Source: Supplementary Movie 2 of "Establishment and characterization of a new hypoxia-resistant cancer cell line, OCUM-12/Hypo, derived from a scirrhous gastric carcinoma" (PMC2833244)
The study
The authors derived a human cell line, OCUM-12, from the ascites of a 58-year-old man with scirrhous gastric carcinoma. From it they derived a daughter line, OCUM-12/Hypo, by keeping cells in 5% and then 1% oxygen for weeks. They compare the two lines in shape, growth, movement, invasion, gene expression and behaviour in mice.

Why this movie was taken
It is one of a pair of live recordings, one per line, made to compare how the cells behave in a dish. According to the text, this one shows the parental OCUM-12 cells. The paper says OCUM-12 experiments were done at 20% oxygen; the condition during this recording is not stated separately. The image is a single greyscale transmitted-light view, with no fluorescent marker and no wound mentioned; the text used here does not give the exact optics. No clock or scale bar is visible in the frames supplied, and frame interval, total duration and magnification are not known.

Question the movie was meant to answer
What shape do the parental cells have, how do they contact one another, and how much, if at all, do they move over time?

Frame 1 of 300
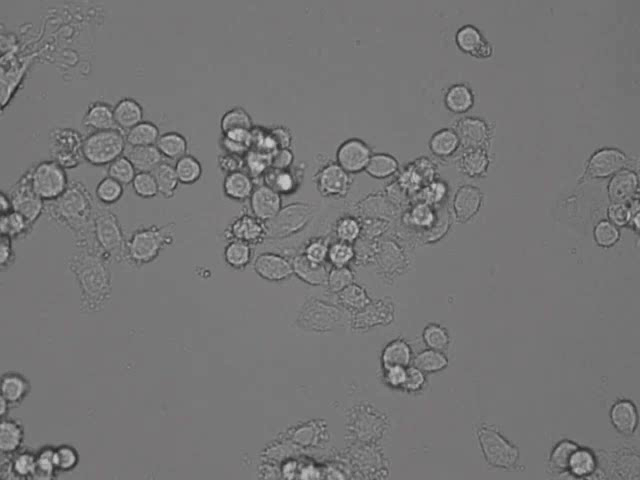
OCUM-12 cells are carcinoma cells that once floated in ascites, so they come from a population that survived with little attachment to a matrix. Scirrhous gastric cancers are typically poorly cohesive, often with weakened E-cadherin junctions, and they spread as scattered cells through stroma and peritoneum. On a dish, a cell's shape reflects a balance: integrin adhesions and actin protrusion flatten it, while cortical actomyosin tension rounds it up. Cadherin contacts decide whether neighbours stay together. The recording asks where the parental line sits in that balance and whether its cells travel, as a baseline for the hypoxia-adapted daughter line.

At the start, the population is sparse and mixed in adhesion. Many cells are round and thick, with sharp refractile rims, so they are probably weakly attached. Others have spread so thin that they barely contrast with the substrate, with ragged, granular margins that suggest small protrusions or retraction fibres. A few are oval or tapered. Cells touch in loose groups and short chains, each keeping its own rounded outline rather than forming a tight epithelial sheet, and some pile into bright heaps. Knobbly surfaces on several cells could be blebs, ruffles or early death; any round cell could be mitotic. One frame cannot separate these, nor show movement.

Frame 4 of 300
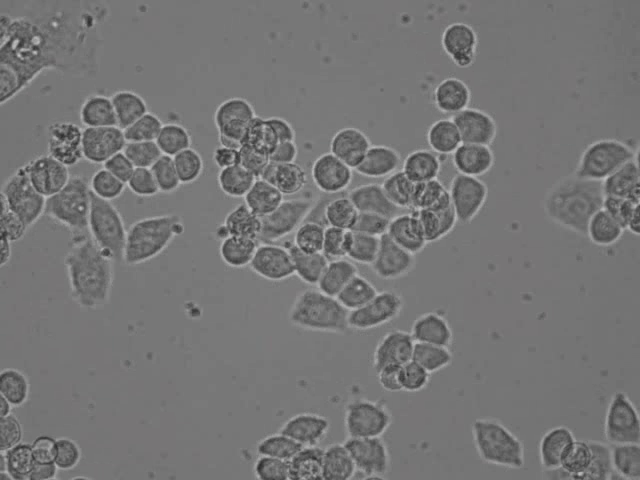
OCUM-12 cells are holding their places and their neighbours: nearly every cell and group can be matched to its earlier position, so there is no sign of net migration yet. The whole field switched contrast at once, which points to a change of focus, so the apparent thickening and smoothing of cells cannot be read as a coordinated response.

This view corrects my first note: many of the "ragged, very thin" cells are substantial bodies with smoother edges, and several groups share straight borders instead of staying separately rounded. Such flattened borders mean neighbours press or adhere together, perhaps through residual cadherin contacts, though crowding alone could do it. Round, tapered and polygonal cells still coexist, and some remain piled up, so attachment is uneven.

The population is also cycling. A round cell in the cluster beside the left group carries a straight dark bar across its full width, most likely chromosomes aligned at metaphase, so at least one round cell is mitotic rather than poorly attached.

An oval cell near the lower right edge now tapers to a point, and the large cell at the upper left shows a broad, thin sheet, perhaps actin-driven spreading. Steady focus is needed to confirm either.

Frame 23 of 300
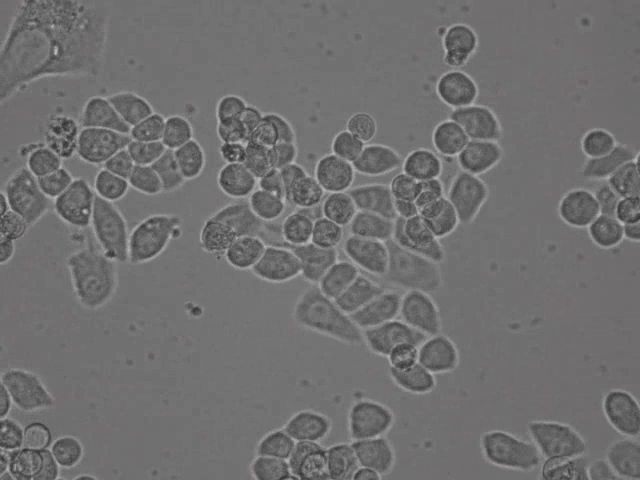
OCUM-12 cells are already dividing, so some of the round bodies were mitotic rather than weakly attached. The barred cell beside the left group splits at the start of this interval into two daughters with a straight shared border, which supports reading the bar as metaphase chromosomes. In the right-hand group, an oval cell rounds up and becomes two, and one product flattens against its neighbours. In the upper central group a large rounded body also becomes two, most likely another division. A broad, thin cell on the right then rounds abruptly, perhaps for the same reason.

Movement is local, and most cells keep their neighbours. A small island below the central group has joined it: its uppermost cell shifted by somewhat less than a cell width toward the chain, then the knobbly cell beneath lengthened and bridged the gap. Directed protrusion followed by cadherin adhesion would explain this, though chance contact between restless cells would too.

Attachment is being built elsewhere. One cell in the central group flattened into a faint sheet, and round cells near the lower corners became angular, consistent with integrin adhesion and actin-driven spreading. The huge spread cell at the upper left advanced into view with its nucleus; it may be a different cell type.

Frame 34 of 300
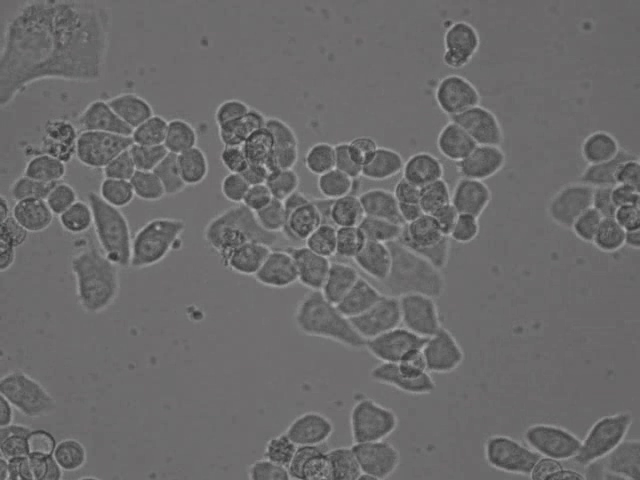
OCUM-12 cells go on dividing, and the full sequence can now be followed. In the centre, a large round cell elongates, pinches at its waist and becomes two smaller round cells that stay in contact, as expected when an actomyosin ring drives cytokinesis. In the left group, a polygonal cell first rounds up, then gives two small cells. A round cell beside the upper central pile develops a band across its middle, probably aligned chromosomes or an early furrow, before two cells occupy its place. The right-hand cell that had rounded up also splits, and one product flattens into a sheet. This favours mitosis over simple contraction, with adhesion rebuilt afterwards.

Daughters remain beside their neighbours, so groups grow by division as well as by contact.

Death runs alongside, with a visible onset. A smooth polygonal cell at the left end of the bottom group is replaced, from one view to the next, by a knot of dark granules and blebs, consistent with apoptosis; nothing here reports caspases, so another form of death is possible. Two older granular bodies, on the left group and the central sheet, also become looser and more fragmented.

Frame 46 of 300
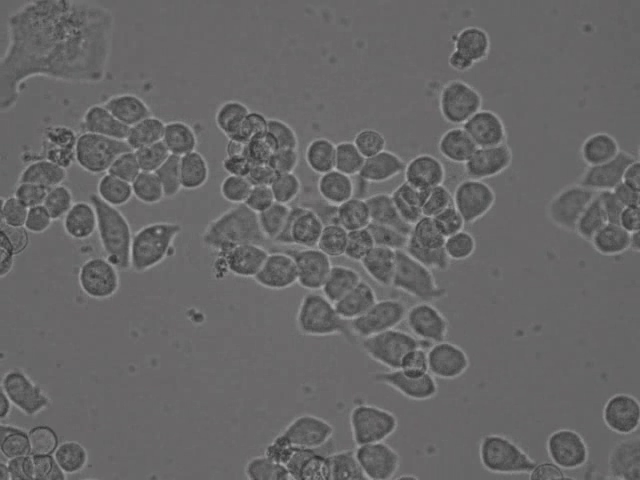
OCUM-12 cells are contracting and loosening their contacts, most clearly late in this interval. In the lower chain, polygonal cells that shared straight borders pull in, open gaps and, in two cases, become nearly round, while the cell on the chain's left side withdraws its long edge. The broad, very thin central cell gathers into a narrow, thicker body with a ragged trailing edge. Actomyosin tension probably outweighed integrin and cadherin adhesion, so these junctions look labile. Distant cells retract too, including one at the right margin and an oval cell at the lower right. They do so one after another over several successive views, so a single shared shock such as temperature or pH is possible but not required. Opening gaps make focus alone unlikely.

Mitosis explains some of the rounding. A rounded cell in the left cluster develops a band and splits into two, and the isolated spread cell below it balls up abruptly; a faint central density in that cell could be chromosomes, but it shows no furrow yet. The upper left island stays joined, so adhesion is uneven. The granular body on the central sheet shrinks to a small fragment cluster, supporting death.

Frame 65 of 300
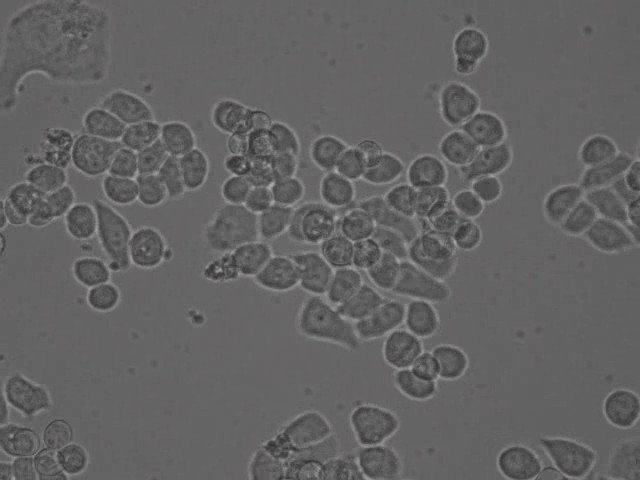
OCUM-12 cells keep dividing, and some of the retraction I described earlier was preparation for mitosis. The isolated cell on the left, which had balled up, splits into two daughters that stay in contact. A tapered cell on the right edge of the central group withdraws its point, rounds, and then becomes two small cells. In the lower chain, a long polygonal cell rounds quickly and develops a straight dark bar, most likely chromosomes aligned at metaphase; it has not divided by the end. The pointed cell on the left also rounds late, but its fate is open.

The general loosening was temporary. Gaps in the lower chain narrow and straight borders return, while one cell there extends a long tapered corner. Renewed integrin and cadherin adhesion would explain this, so lasting damage from a shared disturbance looks less likely. The cells reshape and divide far more than they travel.

The granular body beside the central sheet is larger again, so its earlier shrinkage was not steady breakdown.

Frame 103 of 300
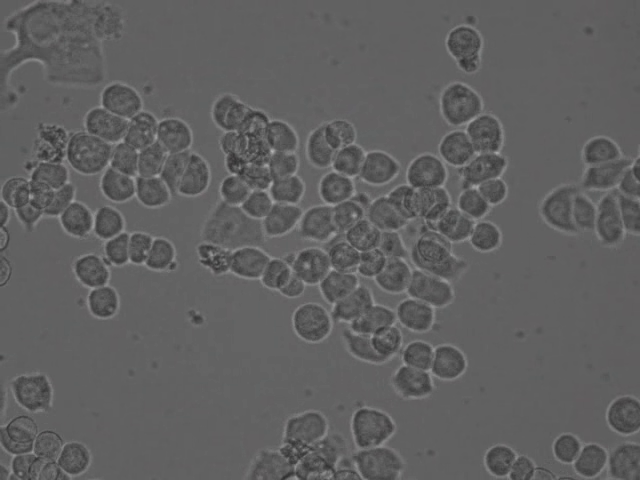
OCUM-12 cells are still proliferating quickly, and several that were rounding have now divided. In the lower chain, the cell with the dark bar splits into two, which supports reading the bar as metaphase chromosomes. The rounded cell in the left group, whose fate I left open, also divides, and its long tapered neighbour rounds and then splits, so three cells become five in a short row. Near the lower right edge, a pointed cell retracts, rounds and yields two daughters, and a cell in the lower central row does the same late on.

A tapered or spread shape is thus a reversible interphase state: before division, cells probably disassemble integrin adhesions and stiffen their cortex. The pointed cell below the centre rounds abruptly and shows a band, probably its metaphase plate, but has not divided yet.

One body in the upper central pile turns coarsely granular, probably from death. The huge upper-left cell retracts its margin between anchored arms, while the groups travel little.

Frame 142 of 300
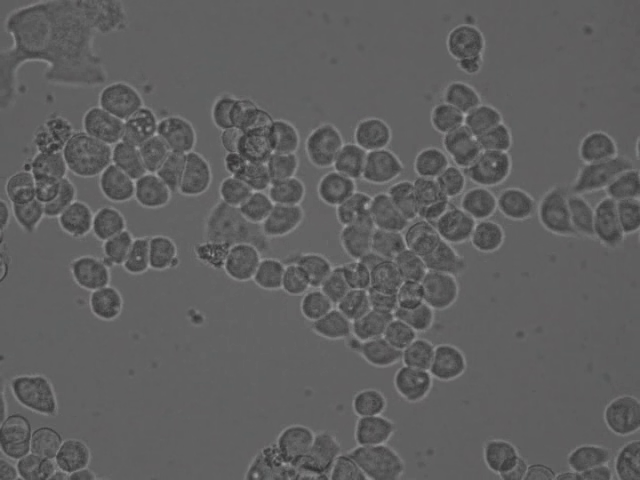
OCUM-12 cells continue to divide, and their daughters now rearrange within the groups. The round cell just below the central group splits early, supporting the metaphase reading. Its daughters begin apart from the group but end touching it, while neighbours shift toward them. In the upper right chain, the top cell and the one beneath it divide separately; the round cell bridging toward the central group also divides. Below the centre, a polygonal cell rounds late and divides quickly.

Movement remains local but is not zero. A small cell overlapping its neighbour slides about one diameter onto open dish and keeps contact with the next cell. Another swings around its neighbour at the right margin. Labile cadherin contacts would permit this, with division perhaps pushing cells apart.

One left-group cell gains bright round inclusions, possibly vacuoles, mucin or early degeneration. The upper pile's granular body now looks rounder and smoother, weakening my suggestion that it was dying.

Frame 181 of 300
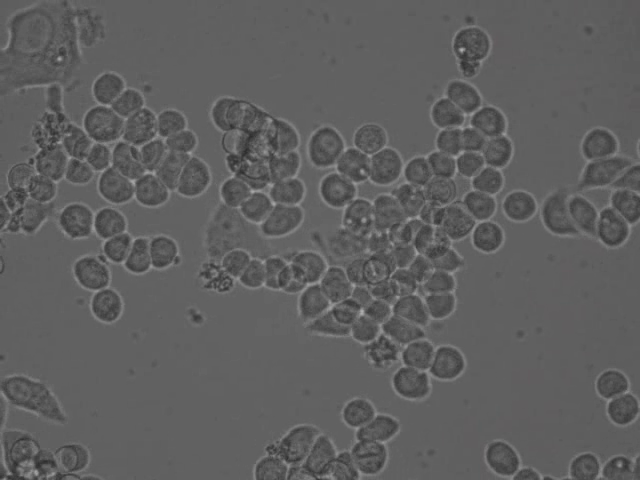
OCUM-12 cells are still dividing faster than they are lost, but one division goes badly wrong. The large cell beside the granular body on the left group, about half again as wide as its neighbours, rounds up and shows an irregular, bent dark line instead of a straight bar. It then breaks into about four small bodies in a single step. This looks like a multipolar division, probably of a polyploid cell with extra spindle poles, although neither DNA nor spindle is labelled.

Ordinary divisions continue around it. The top cell of the left group shows a dark bar, probably its metaphase plate, before becoming two. Cells on that group's right side, on the right flank of the central group, at the left end of the lower row and near the lower right edge also divide. Daughters remain in contact, so the islands become more crowded.

Death strikes abruptly. A tapered cell at the far left edge turns coarsely granular partway through, and late on a smooth elongated cell at the lower edge of the central group becomes a knot of blebs. That suggests apoptosis, with cortical contraction tearing membrane from actin, although violent blebbing alone cannot prove it.

One cell on the central group's left side thins into a sheet with a fine process. Inclusions fade in the left-group cell, weakening degeneration as their explanation, and brighten in the isolated upper-right cell.

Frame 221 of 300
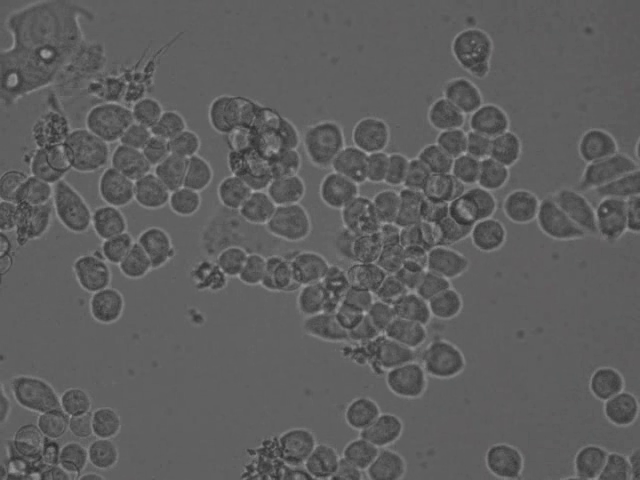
OCUM-12 cells do not complete the multipolar division on the left group: three of its four bodies round toward one another and merge into one large cell with a long thin process, leaving a single small daughter. In other cultured human cells, multipolar divisions are often followed by fusion of the products into multinucleated cells [PMC4891019], so cytokinesis probably regressed here. The small daughter soon lifts into a sharp-edged sphere that overlaps its neighbours, a sign of weak anchorage.

Death is now more obvious. The knot of blebs on the central group breaks into loose fragments, strengthening apoptosis over temporary blebbing. Atop the left group, two sister cells born together disintegrate almost together, the smaller turning granular first. Their remains later bear long, thin, beaded spikes; these resemble apoptopodia, although retraction fibres could look similar. Another smooth cell on the central group's left side breaks into granules, and debris expands beside the bottom group.

Ordinary division continues: the left group's right-hand cell, its inclusion-bearing cell, one cell in the upper central row and one in the bottom group each become two.

A round cell above the upper row slides over its neighbours and returns to open dish. In the lower left corner, round cells emerge around the pile, first out of the focal plane, then sharper; they probably came loose or drifted in. The thin cell on the central group's left side briefly becomes a spindle, then withdraws.

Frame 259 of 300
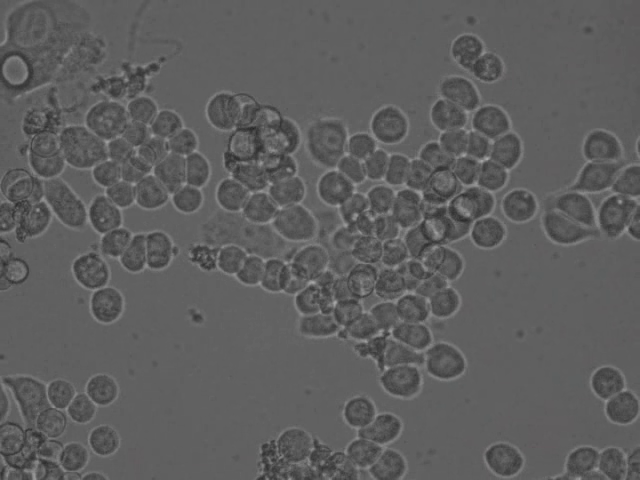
OCUM-12 cells are crowding into a second layer as division continues, while death spreads to another cell. The isolated upper-right cell, which carries bright inclusions, divides rapidly midway; its granular daughters stay in contact, so these inclusions do not prevent mitosis. A cell at the lower left of the left group becomes two early, and the left end of the upper central row splits late. Within the central group, sharp round cells overlap others and shift by about a diameter. Another wanders across cell borders within the left group. Both behave as expected if crowding squeezes out weakly anchored or mitotic cells.

Beside the bottom debris, a smooth cell breaks up into granules, probably another death. On the left group, the corpses stay put while their threads lengthen and curve early on, then lie fixed on the dish. Growth after death argues against retraction fibres and favours apoptotic protrusions. In other work beaded apoptopodia formed on monocytes but not on the cervical or squamous epithelial cells tested [PMC4490561], so that identity remains a guess in a carcinoma cell.

In the lower left corner, loose round cells reshuffle repeatedly, perhaps partly by drift, while their elongated neighbour spreads into an angular sheet. The huge upper-left cell loses one small bright vacuole as another swells severalfold, possibly through fusion or fluid uptake.

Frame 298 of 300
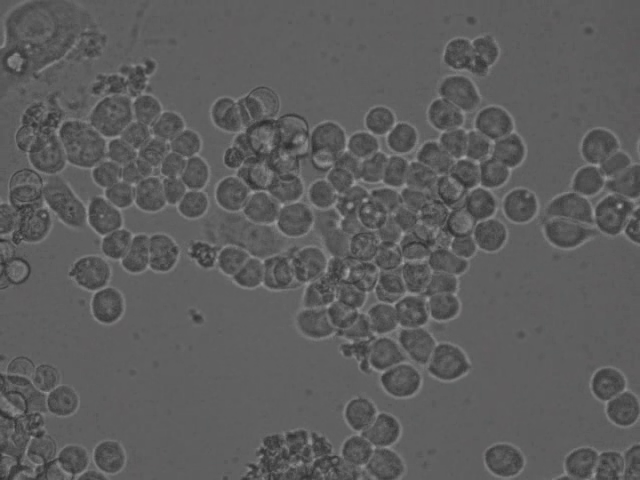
OCUM-12 cells end the recording still proliferating while more die, with no group travelling as a unit. The round cell above the upper central row gives two daughters. Just below that row's left end, a round cell develops an oblique dark bar, probably its metaphase plate, and splits near the end. A polygonal cell in the left group does the same with a faint bar, and its neighbours shift to make room. In the right-hand group, an angular cell withdraws its long borders, rounds and splits quickly, again showing that spreading is reversible. The large spread cell beside the upper central pile also rounds and shows bands across its middle, so it is probably in mitosis, but it has not divided. The smaller bright body that comes to overlap it slid from the pile and is not its daughter.

Death can be just as abrupt: the smooth round cell on the bottom debris is replaced by granules in the last view. One granular upper-right daughter swings around its sister and becomes knobbly, perhaps blebbing.

In the lower left, round cells slide or drift over the spread cell, so weak anchorage permits local rearrangement. The huge cell's swollen vacuole collapses early, perhaps by emptying, so its growth was transient.

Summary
OCUM-12 cells grow as loosely built islands, enlarged by division where cells sit rather than by migration. Times are frame numbers; the file holds only about 100 distinct views, each shown for about three frames, so anything faster than one view is unresolved. The first contrast change follows refocusing. Tapered, polygonal and round cells coexist early, often sharing flattened borders. From about 37 to 46 many retract one after another and open gaps, which partly close by 65. Divisions run from the first views (a barred cell at 4 is two by 7) to the end: cells withdraw extensions, round up, often show a probable metaphase plate, then yield daughters that usually stay in contact. Integrin detachment, cortical actomyosin tension and labile cadherin contacts probably underlie this, but no molecule was imaged.

By 103 most cells are compact, and by 221–298 the central island is crowded and partly stacked. Abrupt, apoptosis-like break-up is visible by 34 and becomes more frequent from about 157. I can follow at least 30 divisions against about eight deaths; the left island grew from 11 cells at frame 4 to about 17 at 298, despite losing two.

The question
Parental cells are mostly round to polygonal, with a tapered or spread minority that is prominent at 34 and scarcer by 103. They touch in chains, islands and heaps, with flattened but easily rearranged borders. They move little: of five cells in a left-hand row, four end within half a cell width of where they were at 103, and the fifth moves less than one cell width. Movement is mainly local sliding, spreading, retraction and displacement after division; loose cells at lower left may also drift.

The movie answers shape and contact clearly, but motility only partly, because speed needs time and length scales. The paired recording, presumably OCUM-12/Hypo, shows mostly separate, spindle-shaped cells with long processes that rearrange more from view to view, but its frame interval is also unknown.

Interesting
1. One large left-group cell divides into about four bodies at 181, and three merge back into one by 190. This suggests a multipolar division with failed cytokinesis, a route to polyploid cells. Confidence: high for the shapes, moderate for the cause. Test: histone, tubulin and membrane reporters, with ploidy counts.

2. Daughters often stay compact for a long time. Elongated left-group and lower-right cells give compact cells by 103, and most remain so at 298. One in the left row tapers again from about 196, so rounding is slow to reverse, not permanent. Weak adhesion, crowding or imaging stress could explain it. Confidence: high for shape, low for cause. Test: lineage tracking on different matrices, with paxillin and actin reporters and low-light controls.

3. Death clusters in space and lineage. The bottom group loses cells at 34, about 247 and 298, and two sisters atop the left group die almost together by 202. Corpses might harm neighbours, these cells might share poor anchorage, or sisters might inherit the same damage. Confidence: moderate for clustering, low for contagion. Test: caspase and membrane-permeability reporters, with spatial and lineage statistics.

4. Sharp circular outlines lie over other cells from 181 to 298. The clearest ones wander across cell borders, which favours stacking over entosis, in which one cell enters another. Confidence: moderate. Test: confocal membrane imaging with lysosome markers.

